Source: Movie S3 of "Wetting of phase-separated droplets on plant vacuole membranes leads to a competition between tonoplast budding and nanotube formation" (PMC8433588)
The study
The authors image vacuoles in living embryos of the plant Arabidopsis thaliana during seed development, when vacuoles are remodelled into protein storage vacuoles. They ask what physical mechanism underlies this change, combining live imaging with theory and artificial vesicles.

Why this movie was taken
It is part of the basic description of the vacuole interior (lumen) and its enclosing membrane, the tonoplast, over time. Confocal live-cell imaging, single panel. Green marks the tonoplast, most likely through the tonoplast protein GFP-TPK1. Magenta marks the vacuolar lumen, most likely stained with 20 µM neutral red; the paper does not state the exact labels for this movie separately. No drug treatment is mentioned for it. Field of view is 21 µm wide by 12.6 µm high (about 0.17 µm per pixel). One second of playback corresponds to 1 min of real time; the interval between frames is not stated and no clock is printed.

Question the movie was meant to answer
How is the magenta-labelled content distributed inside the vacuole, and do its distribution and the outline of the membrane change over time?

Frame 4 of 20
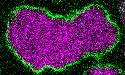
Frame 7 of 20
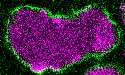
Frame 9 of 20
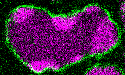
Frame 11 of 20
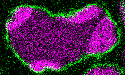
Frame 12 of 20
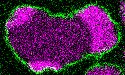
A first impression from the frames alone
A well-mixed vacuole demixes within a few frames while being imaged. Frames: the lumen is uniform apart from noise through frame 4, dye builds up faintly in the right lobe at frame 5, and several dye-rich regions exist by frames 8 to 9 while the central lumen dims. The tonoplast outline barely changes, so a large focus jump is unlikely. Knowledge: vacuole remodelling in maturing seeds takes days, so such an abrupt onset is notable. Inference: the vacuole was near a phase boundary and something carried it across, such as protein supply, pH or ions, or the imaging itself through light, heat or neutral red, a weak base that can shift lumenal pH. Drops drifting in from other planes remain possible.

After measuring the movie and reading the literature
A seed vacuole's contents separate within minutes
In one living Arabidopsis embryo vacuole the evenly dyed contents separate into dye-rich droplets and a paler liquid over a minute or two, as the authors already show and describe; what sets it off was not tested.

First the limits. This is one drug-free event in one vacuole, in one optical plane. The test that would settle whether droplets already existed elsewhere, a z-stack from before onset, cannot be run, nor can any test of the trigger.

During seed maturation, Arabidopsis embryo vacuoles fill with storage protein, which gathers in liquid droplets that wet the tonoplast. The first reader saw a uniform vacuole separate into dye-rich and dye-poor regions within a few frames and asked whether imaging set it off.

The observation is right. After drift correction, no spot in frame 4 exceeds the spread of frames 1-3; the right-lobe patch does so at frame 5 and rises steadily. Patches at the lower wall and the top follow by frames 7-9. Lumen contrast rises about fivefold while a shuffled-pixel control stays flat. The outline hardly moves and no frame is repeated.

The paler phase is the most informative measurement. The central lumen loses about 30% by frames 7-8, also relative to the neighbour, and about half its raw signal by frame 20, while dense regions grow to 38% of the area. Ready-made droplets drifting into view would not drain the rest of the lumen. Against a tidy account, total in-plane signal dips about 14% before it partly recovers, dense pixels are partly clipped, and the lumen area grows about 6%. Some droplets probably formed off-plane first (inference), so a single plane cannot date the true onset.

In Movie S7, 3 of 3 measured vacuoles go from uniform to demixed, at different times, but after hexanediol washout. S5 shows dissolution, S4 starts demixed, S1 and S2 show no lumen channel.

The paper reports the finding. Figure 1G is this movie; its legend and text call it spontaneous droplet formation by a phase-separation-like process. Development over days is no contradiction: a slow change can end in a fast crossing of a phase boundary (inference).

What remains is the trigger. The full text and supplement contain no undyed, unlit or graded-laser control. I first took the neighbouring vacuole as evidence against a light effect; re-testing showed that too little of it is in view and its profile is not clearly uniform, so that argument is dropped. Light alters pigment-filled maize vacuoles and salinity controls glycinin condensates in vitro, but neither shows this case. The event is real and already published; its cause is untested.

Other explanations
(1) Pre-existing droplets moving into the plane as the whole explanation: 7%. For: in-plane signal falls before dense area appears, mask area grows slightly, single plane. Against: the dilute lumen drains while patches grow at four or more wall sites. Decisive test, a z-stack from before onset, cannot be run. Droplets forming off-plane first and spreading into view is likely and compatible with demixing. (2) Focus, drift or bleaching alone: 3%. Against: registered analysis still shows the f5 patch, the outline is stable, bleaching cannot brighten patches; the neighbour control is weak. (3) Imaging or neutral red as trigger (a cause within true demixing, not an alternative to it): about 20%. For: onset inside the recording; neutral red is a weak base (established knowledge); no undyed, unlit or dose control reported. Against: only that S7 vacuoles start at different times under one scan, confounded by washout; recordings that catch onset were probably chosen (inference). My earlier argument that the scanned neighbour stays uniform is withdrawn: too little of it is in view and its profile is not clearly uniform. (4) Unreported hexanediol washout before S3: about 3%; the paper calls S3 spontaneous and its legend names no drug.

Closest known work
PMC8433588 (opened): the source; same movie, same event, same reading as phase separation; it does not test the trigger. PMC10203268 (opened by passages): soybean glycinin condensates on vesicles; salinity shifts drive wetting transitions and phase separation inside droplets; same kind of protein and physics, but in vitro. PMC1177971 (opened by passages): light makes anthocyanin vacuoles fuse, their inclusions coalesce and pigment spread into the sap in maize cells; light alters vacuolar bodies, but different cells, pigment and partly opposite direction. PMC8999119 (abstract only, not opened): subdomains in soybean storage vacuoles. Left as new: nothing about the event; only an untested question about its trigger.

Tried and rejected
Noise (shuffle control); repeated frames (max correlation 0.66); drift (registered re-test, a check, which also removed the apparent f4 spot); focus (outline); bleaching (patches brighten); ready-made droplets as the whole story (dilute loss). The CV measure found the visible demixing in S7. Neighbour uniformity tested and found inconclusive, so dropped as evidence. Ten searches (openly licensed titles and abstracts only) gave no report of imaging- or neutral-red-induced demixing of storage vacuoles.

